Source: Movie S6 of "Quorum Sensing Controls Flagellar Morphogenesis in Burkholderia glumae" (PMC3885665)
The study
B. glumae is a rod-shaped rice pathogen that can carry flagella. The authors compare wild type (BGR1) with quorum-sensing mutants at 28°C and 37°C, looking at flagella by electron microscopy and at the movement of individual cells by light microscopy.

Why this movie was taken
It is one of a set of 12 covering wild type, two mutants and a chemically supplemented mutant. This one shows BGS2, a tofI::Ω mutant lacking the enzyme that makes the quorum-sensing signal C8-HSL; the caption mentions no added signal. Cells were grown at 37°C; the methods describe sampling from 0.3% soft agar plates after 20 h, and the results say cells were observed in LB broth. The plate region sampled is not stated for this movie. Single panel, phase contrast, 40× objective, no fluorescent marker. Clips are said to run 30 s, but the frame interval of this file is not given; no clock or scale bar is visible in the supplied frames.

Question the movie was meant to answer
How, if at all, do individual cells of this mutant move at 37°C?

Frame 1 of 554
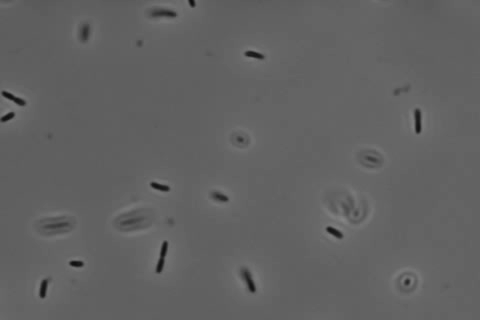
These are rod-shaped *B. glumae* cells suspended in liquid, each of which can swim only if it has built working flagella, rotary motors that turn helical filaments using ion flow across the membrane. In wild type, the enzyme TofI makes C8-HSL; as this signal accumulates, it binds the receptor TofR, and earlier work places the regulator QsmR and then the flagellar master regulator FlhDC downstream. BGS2 lacks TofI, so with no added signal that route should stay largely silent. The movie asks whether cells grown at 37°C can still propel themselves, or only jiggle and drift under Brownian motion and flow.

The population sits dispersed, mostly as single rods at mixed orientations. Some lie flat in the focal plane; others, blurred or ringed, are above or below it, and the compact ringed spots are probably rods seen end-on. Two rods show a waist near the middle, consistent with late division or daughters not yet separated, so losing the signal has not prevented normal-looking rods from forming. Flagella are too thin to resolve here, and one still cannot reveal motility. The test is whether rods later make sustained, independently directed runs, rather than small random wobbles or a shared drift.

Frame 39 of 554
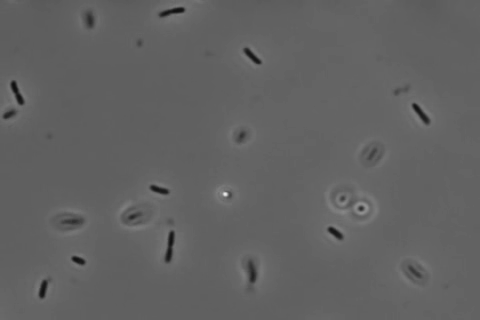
These cells are being moved by the fluid around them rather than swimming. Over the interval no rod makes a run, and each ends within about a body length of where it began. If the clip runs 30 s, this is roughly 2 s, when a typical flagellated swimmer would travel many body lengths. The rods mainly turn: one near the centre rocks back and forth, while its neighbour repeatedly switches between lying flatter and standing end-on. Such reversing, directionless rotation fits water molecules buffeting a small, passive body.

Many cells also shift slightly the same way while the fixed specks stay put, so a weak current probably carries them. The ringed spot at lower right turned into a lengthwise rod, supporting the end-on reading. Both waisted pairs turn as units, so the daughters remain joined.

This is consistent with a silent TofI–QsmR–FlhDC route, but cells lacking flagella and cells with stalled ones would look alike here.

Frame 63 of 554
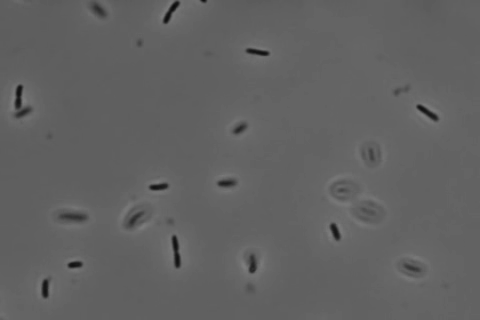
Thermal motion, rather than flagellar thrust, still best explains how these cells move. Every rod I can follow finishes within about a body length of its start, in scattered directions. Averaged over the free rods, though, the cells still creep the way they did before, by roughly a tenth of a body length per second if the clip lasts 30 s, so the weak current probably continues beneath the random motion.

Turning is more obvious. The bright end-on cell near the centre tips flat, and the two neighbouring ringed cells on the right do too, but at different times: one early, the other only near the end. Shear flow would tend to turn close neighbours together, so this mismatch favours independent molecular collisions. The waisted pair at the top swings from nearly flat to steep while staying joined. For rods of typical bacterial size, tens of degrees in roughly a second is plausible rotational diffusion.

The small rod beside the left-hand pair makes one of the largest shifts, nearly its own length, ending by the pair's lower pole. It did not continue into a run, and its different focus leaves contact uncertain. Weak or stalled flagella remain possible.

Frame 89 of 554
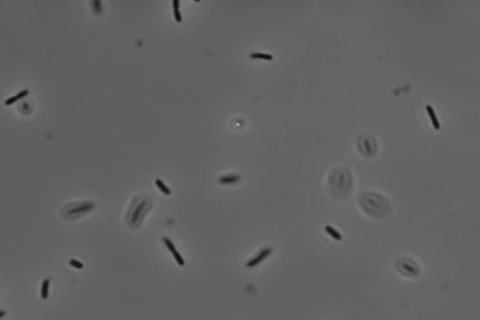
The cells are still turning passively without propelling themselves. Over about 1.4 s, if the clip lasts 30 s, each rod I can follow stays within about a body length of its start. The short rod above the centre rises from lying flat to a bright end-on spot, while the cell just below it, which had tipped flat earlier, stays flat and hardly turns. The steeply tilted long rod lower down settles flat. The two waisted pairs turn in opposite senses, and the shortest rod at lower left tilts one way, returns and tilts the other. Such unsynchronised, reversing rotation is expected from thermal collisions, rather than from steady thrust or a common shear.

The left-hand pair swings through a large angle while its small companion rises end-on, so the two are probably close neighbours rather than rigidly attached. The strongly ringed cells on the right, at another depth, shift slightly the way most free rods are creeping, as a weak shared current would carry them. The upright rod at lower left barely moves; glass adhesion could explain that, but is unproven. Weak or stalled flagella remain possible.

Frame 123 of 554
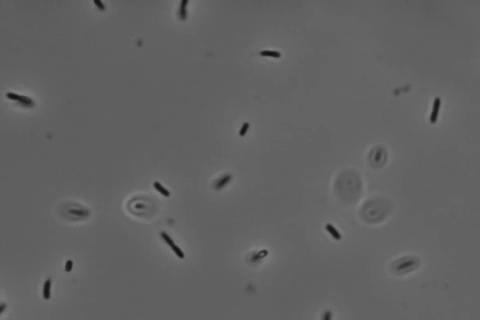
Brownian rotation still accounts for what these cells do, and no rod converts its turning into a run. Each rod I can follow stays within about a body length of its start over roughly 1.8 s, if the clip lasts 30 s. The end-on cell near the centre tips flat early, whereas the long rod below it and the large ringed rod to its left stay lengthwise at first, then rise steeply near the end. Such staggered timing points to independent collisions rather than one shear.

Cell size fits loosely too: the shortest rod at lower left swings through nearly a right angle, while the central waisted pair shifts only several degrees. Drag against rotation rises steeply with length, so short rods should turn more. The left-hand pair is an exception, turning far for its length; its companion stays with it and now overlaps its end, so loose contact is more plausible than I suggested earlier. Passive motion fits a silent flagellar route, but cannot show whether filaments are present.

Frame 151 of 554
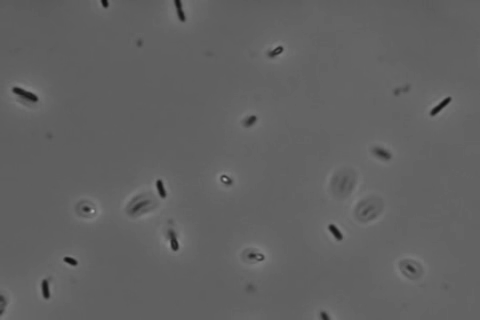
Thermal collisions keep reorienting these cells, and still none generates a run: over about 1.5 s, if the clip lasts 30 s, each rod I can follow stays within about a body length of its start, with scattered shifts on top of the weak shared drift.

The central waisted pair now tips steeply, one daughter leaving focus while the other stays sharper, so the two still move as one stiff unit. Its large tilt weakens my earlier contrast between long and short rods, which relied mainly on turning within the focal plane. Nearby, the rod right of the pair is steepest early, lies flatter midway and then tilts again, whereas the left ringed rod rises end-on only midway and stays steep. The ringed cell between them turns lengthwise meanwhile, so one shared shear is unlikely.

The long rod at upper right turns roughly 35° in one sense. A weak motor could do that, but rotational diffusion can too over this time, and the cell gains no thrust. Non-swimming remains consistent with loss of TofI-made signal; this clip alone cannot establish the cause.

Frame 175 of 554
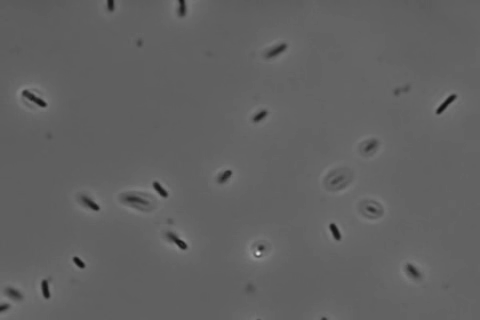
Thermal buffeting still accounts for this interval, and the cells reorient strongly without propelling themselves. Over about 1.3 s, if the clip lasts 30 s, each rod I can follow stays within about a body length of its start.

Two rods in the right-hand group turn roughly 100° in opposite senses, while the ringed cell between them turns less and the sharp rod below only rocks. A shared swirl would not sort neighbours this way. Turns this large and one-sided are at the high end for diffusion, but partly tilted rods can swing faster in projection. A weak motor in these two remains possible, although they gain no thrust. The rod nearer the centre, by contrast, tips one way from upright, returns to upright and then tips the other way, as random torques would produce. The rod right of the central waisted pair goes from partly tilted to fully end-on late, showing as a bright spot.

The upright lower-left rod again stays in place and only rocks slightly, while the short rod beside it shifts and turns, making partial adhesion to the glass more plausible.

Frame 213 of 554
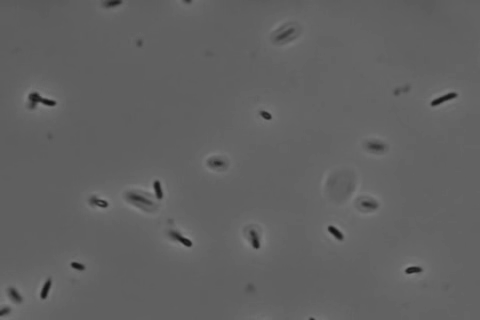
Random thermal torques still explain these cells' motion, and the turning I flagged as a possible weak motor now looks less driven. The lower ringed rod in the right-hand group tilts one way and then back, while the upper one flips through end-on early and then slowly lies flatter. The long rod at upper right turns roughly 30° and swings slightly back near the end. A slipping or feeble motor is not excluded, but steady rotation would not be expected to reverse so readily.

The topmost ringed rod makes the largest excursion, about one body length over roughly 2 s if the clip lasts 30 s. Its axis swings while it creeps and defocuses, so drift or diffusion fits better than swimming along its axis.

The upright lower-left rod now pivots some 35° about a nearly fixed centre, so firm adhesion along its length, which I had leaned toward, is unlikely. The left-hand pair's companion remains at one end, supporting loose attachment.

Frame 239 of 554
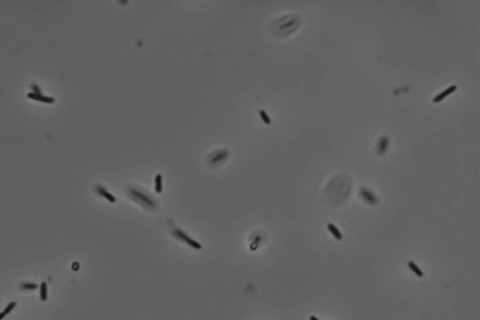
Thermal collisions continue to rotate these cells without propulsion, and some now reverse tilts seen earlier. Over about 1.4 s, if the clip lasts 30 s, each rod I can follow stays within roughly a body length of its start.

The left ringed rod swings through fully end-on midway and then lies flat, while the short rod below it does the opposite, ending upright. The central waisted pair settles back from its steep tilt, its waist plain again and its daughters still joined. In the right-hand group, the upper ringed rod wavers back and forth before swinging steep late, as accumulated random torques would do.

At lower left, one rod creeps about a body length toward the upright rod while turning. Its path starts oblique to its axis, so drift or diffusion fits better than thrust. The left-hand pair's companion keeps its place at one end but changes angle, favouring a loose, hinge-like attachment. Weak motors remain unexcluded.

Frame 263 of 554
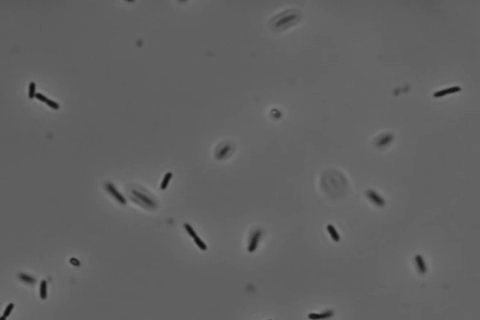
Thermal collisions still turn and nudge these cells without producing swimming: over about 1.3 s, if the clip lasts 30 s, each rod I can follow stays within about a body length of its start. The short rod above the centre swings one way, then partly back, before standing end-on late, while the ringed rod below it stays lengthwise and turns to and fro by some 20–40° without settling on a direction. At lower left, the rod that had crept toward the upright one now turns and backs off slightly, as a random walk would and a forward run would not.

The left-hand companion gives the clearest new evidence. It comes into the same focus as the waisted pair and opens and closes its angle while staying beside the same pole, which strengthens the case for a flexible contact. It may be a sibling whose separation is nearly complete, though sticky envelopes could do the same. The central waisted pair, by contrast, levels out and turns steeper as one stiff unit, suggesting that its daughters still share more wall.

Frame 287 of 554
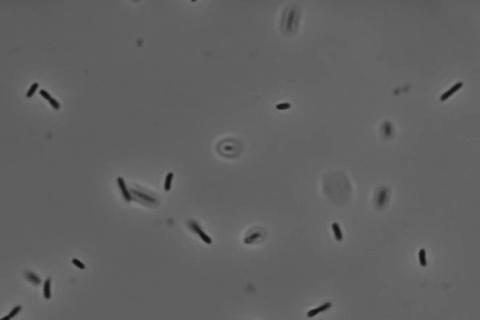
Thermal torques still reorient these cells without swimming: over about 1.3 s, if the clip lasts 30 s, each rod I can follow stays within about a body length of its start. The short rod above the centre remains close to end-on for most of the interval, wavering slightly, then lies flat at the end. The ringed rod below it does the reverse, flattening first and steepening late. The two ringed or blurred rods on the right turn in opposite senses again, arguing against a shared swirl. The central waisted pair tilts again as one stiff unit.

The left-hand companion makes me soften my hinge interpretation. It swings from leaning one way to the other, a small gap opens, and its upper end rather than its lower pole now lies nearest the pair. A fixed hinge should keep the same poles together, so a slack tether or mere proximity is now more plausible. Neither that swing nor any other turn yields a run, though weak or stalled flagella remain unexcluded.

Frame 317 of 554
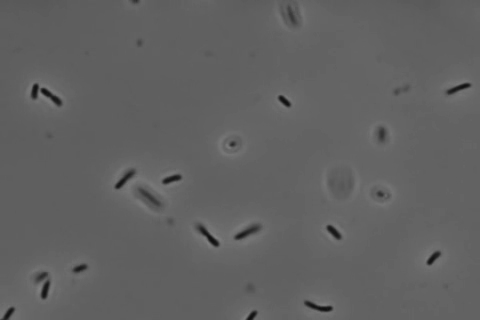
Thermal torques still dominate, and no cell swims: over about 1.6 s, if the clip lasts 30 s, each rod I can follow stays within about a body length of its start. The long rod left of centre and the shorter one beside it both swing some 65° in the same sense, and the defocused rod between them turns slightly that way too, so a weak local shear may contribute here. It cannot be field-wide, because the small rods at lower left and right of centre turn the opposite way.

The left-hand companion touches the waisted pair's upper pole, then pulls away and swings back, which keeps a slack tether or chance proximity more plausible than a hinge.

The long rod at the lower edge goes from nearly straight to clearly bowed. A rigid, slightly bent cell rolling about its long axis would look like this, as would flexing at an unfinished division site. A new rod enters at the lower edge but only creeps, as drift would produce.

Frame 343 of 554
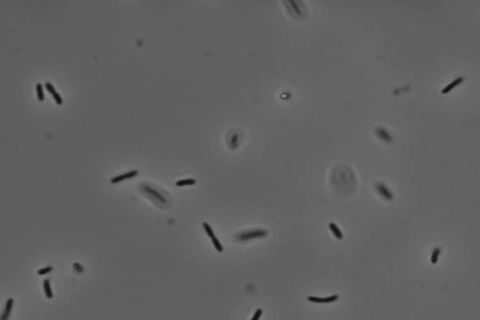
Thermal torques still dominate and no cell swims: over about 1.4 s, if the clip lasts 30 s, each rod I can follow stays within about a body length of its start. The short rod above the centre rises end-on late, while the ringed rod below it stays end-on before turning lengthwise.

The trio left of centre again turns together, first one way and then back. That strengthens a local, fluctuating flow coupling these neighbours, although chance agreement among three cells is possible. The rod to the right of the central waisted pair does the reverse, so the flow would have to be very local.

The left-hand companion swings from meeting the pair's upper pole at an angle to lying beside it, nearly parallel across a small gap, with no sign of a rigid joint. The bowed rod at the lower edge stays bowed as it turns in plane, favouring a lasting bend over momentary flexing, though a bend at an unfinished division site remains possible.

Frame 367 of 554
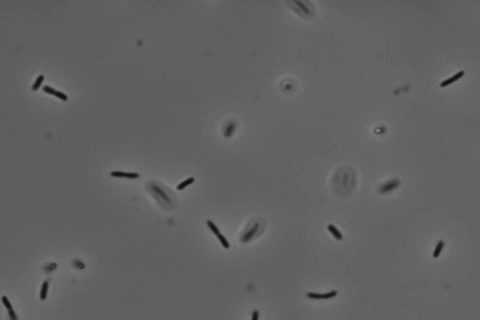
Thermal torques still turn these cells without propelling them: over about 1.3 s, if the clip lasts 30 s, each rod I can follow stays within about a body length of its start. The short rod above the centre tips from end-on to lengthwise and back, while the upper rod on the right rises end-on only late. The central waisted pair and the rod beside it turn in opposite senses, then both reverse.

The trio left of centre no longer agrees: the long rod turns one way and the shorter one the other, so I retract my claim of strengthened flow coupling; chance agreement explains it better.

The left-hand companion meets the waisted pair's pole, then slips slightly apart as the two counter-rotate. Staying close this long while changing contact favours a slack tether over mere proximity. The rod at the lower-left corner now shows a waist, probably another late divider, while the rod entering below backs out a little, as diffusion or drift allows.

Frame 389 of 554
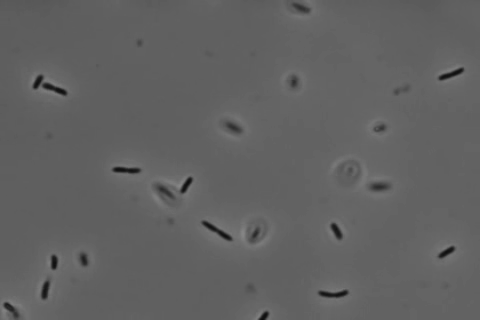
Thermal torques still turn these cells without propelling them: over about 1.2 s, if the clip lasts 30 s, no rod makes a run. The ringed rod above the central waisted pair rises end-on, then lies flat in a different direction, while the short rod left of centre swings past upright and back. The rod beside the central pair flattens first, then steepens as the pair turns slowly.

The bowed rod creeps about a third of its length along its own axis. Feeble thrust could do that, but rods diffuse more easily lengthwise, and the rod at the lower edge shifts the same way while pointing elsewhere, so weak local drift is likelier. The bowed cell's bend now coincides with a faint midcell notch, making a bend at an unfinished division site more plausible than a curved wall. The long rods left of centre and at upper right also show waists, so late dividers are commoner than I first counted, consistent with cell division continuing in cells that do not swim.

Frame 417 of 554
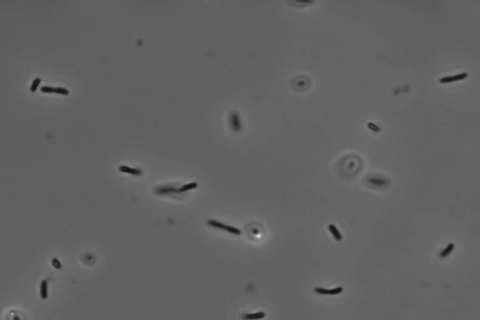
Thermal torques still turn these cells, and no rod makes a run over about 1.5 s, if the clip lasts 30 s. The topmost rod drifts partly out of view, but it moves mostly sideways to its long axis as that axis levels out. Flagellar thrust would push a rod mainly lengthwise, so drift or diffusion fits better.

The rod beside the central waisted pair stays lengthwise at first and then tips end-on, while the pair flattens and partly swings back. The long rod at upper right also turns past level and returns, as a random torque allows. Left of centre, the shorter rod and its defocused neighbour rotate in opposite senses until they overlap; their different focus suggests crossing at different depths, with contact uncertain.

The bowed rod keeps its bend, but its notch is now less distinct, so a curved wall remains as plausible as an unfinished division site. Weak or stalled flagella also remain unexcluded.

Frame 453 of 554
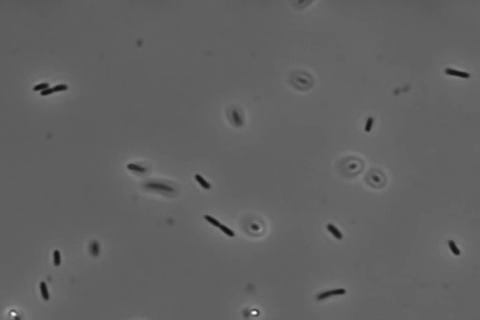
Thermal torques still turn these cells without propelling them: over about 2 s, if the clip lasts 30 s, each rod I can follow stays within about a body length of its start. The short rod left of centre separates from its defocused neighbour while turning roughly 70°, so that overlap was probably a crossing at different depths. The upper rod of that trio tips steeply and partly back. The central waisted pair levels and then turns back well past its starting slope, some 15° one way and about 35° the other, a reversal expected of random collisions.

The left-hand companion swings from the waisted pair's pole to lie alongside one daughter as the pair turns oppositely, which again suits a slack tether better than a rigid joint.

The bowed rod's bend passes through nearly straight and then faces the opposite way. A fixed curve rolling about the long axis, the easiest rotation for a rod, explains this simply, though a flexible division site bending both ways could too. Weak or stalled flagella remain unexcluded.

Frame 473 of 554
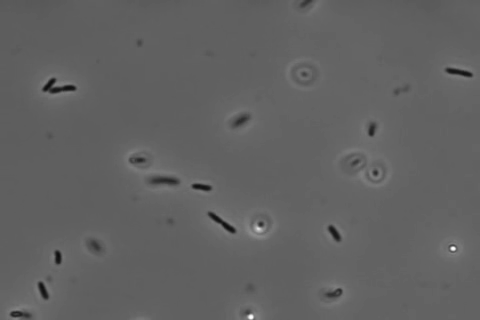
Thermal torques still reorient these cells without propelling them: over about 1.1 s, if the clip lasts 30 s, no rod makes a run. The rod at lower right tips from lengthwise to a small bright spot without leaving its place. An upright rod offers a longer optical path and can look bright in phase contrast, so this is a change of orientation, not a spore or a lysing cell. The rod beside the central waisted pair lies flatter midway, then stands end-on, while the corner rod at lower left starts upright and tips over. The ringed rod above the centre swings one way, then reverses and turns much farther.

The bowed rod tilts until one end is ringed and the other blurred. Foreshortening would exaggerate a modest bend into this hook, so a fixed curve and a flexible division site both remain possible.

The left-hand companion opens from nearly parallel to a V of roughly 40°, with its lower pole by the pair's end, again suiting a slack tether. Weak or stalled flagella remain unexcluded.

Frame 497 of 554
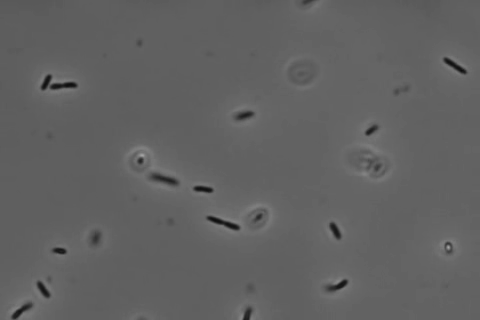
Thermal torques still reorient these cells without propelling them: over about 1.3 s, if the clip lasts 30 s, each rod I can follow stays within about a body length of its start. The clearest evidence is at the lower edge, where the bright spot tips over early into an ordinary dark rod. This supports reading the similar spot at lower right as an upright cell; that one elongates, returns to a spot, then tilts again. At lower left, the rod that had crept toward the upright one turns nearly a right angle, mostly in the second half, while the short rods at and left of centre rock back and forth.

The bowed rod first tips until one end is a bright spot, then its hook opens into a shallow curve as it levels, so foreshortening did exaggerate the bend; its cause remains open. The corner rod flattens too, showing its waist again.

The left-hand companion swings across the waisted pair's end, then parts by a small gap, so a slack tether or proximity both fit. Weak or stalled flagella remain unexcluded.

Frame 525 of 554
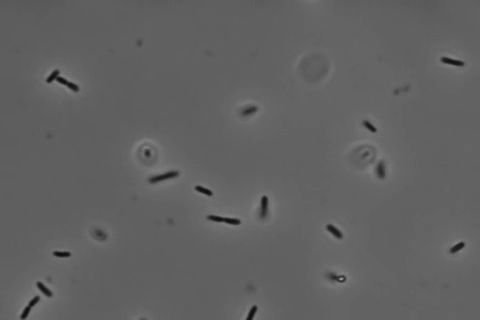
Thermal torques still reorient these cells without propelling them: over about 1.5 s, if the clip lasts 30 s, each rod I can follow stays within about a body length of its start. The bright spot at lower right holds until midway, then tips into an ordinary dark rod, confirming that it was an upright cell. The short rod right of centre swings roughly 100° early, then only wavers. The long rod at upper right turns past level and back, a reversal typical of random torque.

In the bowed rod, one end turns bright and ringed late while the other stays blurred and dark. That end probably points nearly along the optical axis with the rest lying flatter, favouring a real kink, though simple tilt could contribute.

The left-hand companion and the waisted pair shift from pole-to-pole to a T, the pair's pole now against the companion's side. This weakens my tether between sibling poles; non-specific stickiness or proximity fits as well. Weak or stalled flagella remain unexcluded.

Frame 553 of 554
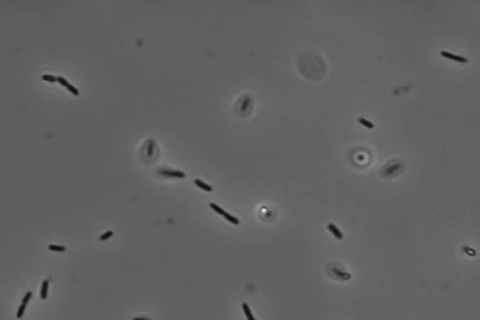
Thermal torques keep turning these cells without propulsion to the end: over about 1.5 s, if the clip lasts 30 s, each rod I can follow stays within about a body length of its start. The rod beside the central waisted pair holds its lengthwise pose for most of the interval, then tips to a bright end-on spot. The left ringed rod does the reverse, leaving end-on early and then wavering. The central pair and the long rod to its left both turn about 25–30° in the same sense while the short rod between them rocks back and forth, so a shared flow is not needed.

The left-hand companion parts from the waisted pair and then meets its upper pole end-to-end, so a sibling tether, stickiness and proximity all remain possible.

Across the sampled intervals I saw no sustained run, which fits a largely silent TofI–QsmR–FlhDC route at 37°C. Without flagellar imaging or a signal-supplemented comparison, this clip cannot separate absent from stalled flagella, or signal loss from temperature.

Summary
*B. glumae* swims when rotary motors turn its helical flagella. In wild type, TofI makes C8-HSL, which acts with its receptor TofR; earlier work places QsmR and the flagellar regulator FlhDC downstream (PMC11478832). BGS2 lacks TofI, and its cells behave here as passive particles. If the clip lasts 30 s, frames 1, 151, 287, 417 and 553 fall near 0, 8, 15, 22 and 30 s. Throughout, rods tip end-on, flatten and reverse their turns out of step with neighbours, as thermal torques would produce.

A weak shared drift of about a tenth of a body length per second underlies the random motion and accumulates. Both waisted pairs, the long upper-right rod and others end roughly two body lengths or more away, in broadly similar directions, while specks stay fixed. With the drift removed, the cells' spread doubles when the waiting time is quadrupled (18 to 72 frames), which is the mark of diffusion. Two rods hold their places.

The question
In this field, the mutant's cells do not swim at 37°C; they rotate randomly, diffuse and drift. The movie answers that clearly. Over half-second steps, rods shift almost as much sideways as lengthwise, and none moves a body length. In the companion clip of wild type at 37°C, more than half of such steps exceed a body length and motion runs mainly along the cell axis, as flagellar thrust requires.

The companion clips also narrow the cause, though each shows one field. BGS2 given C8-HSL swims vigorously at 37°C, so the missing signal, rather than heat alone or dead cells, best explains the failure. BGS9, the *qsmR* mutant (PMC5347341), is as passive as BGS2 at 37°C, which fits a TofI–QsmR route to flagella. But BGS2 cells from the O region at 28°C swim without added signal, so that route is not required under all conditions; at lower temperature something else must supply working flagella. Absent flagella and stalled motors would still look alike here and need electron microscopy or flagellar staining to separate.

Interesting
1. Two rods, one upright at lower left and one right of centre below the ringed group, rock but stay within a small fraction of a body length while others drift (frames 1–553). Attachment to the glass at a point is likely; I am fairly confident. A flagellar tether with a working motor should spin the body, which I did not see. Gentle flow and flagellar staining could identify the attachment.

2. Several cells have midcell waists, and two pairs stay joined throughout. Division may continue without the signal, or daughters may separate slowly. The waists are clear; the cause is uncertain. Membrane staining and time-lapse imaging of mutant and wild type would distinguish these. The same staining could show whether the bowed rod (frame 417) bends at a septum.

3. A short rod accompanies the left waisted pair throughout but changes which surfaces meet. Weak stickiness or a slack tether is plausible, with low to moderate confidence, since shared drift also keeps neighbours together. Gentle flow, plus envelope or polysaccharide staining, could test this.

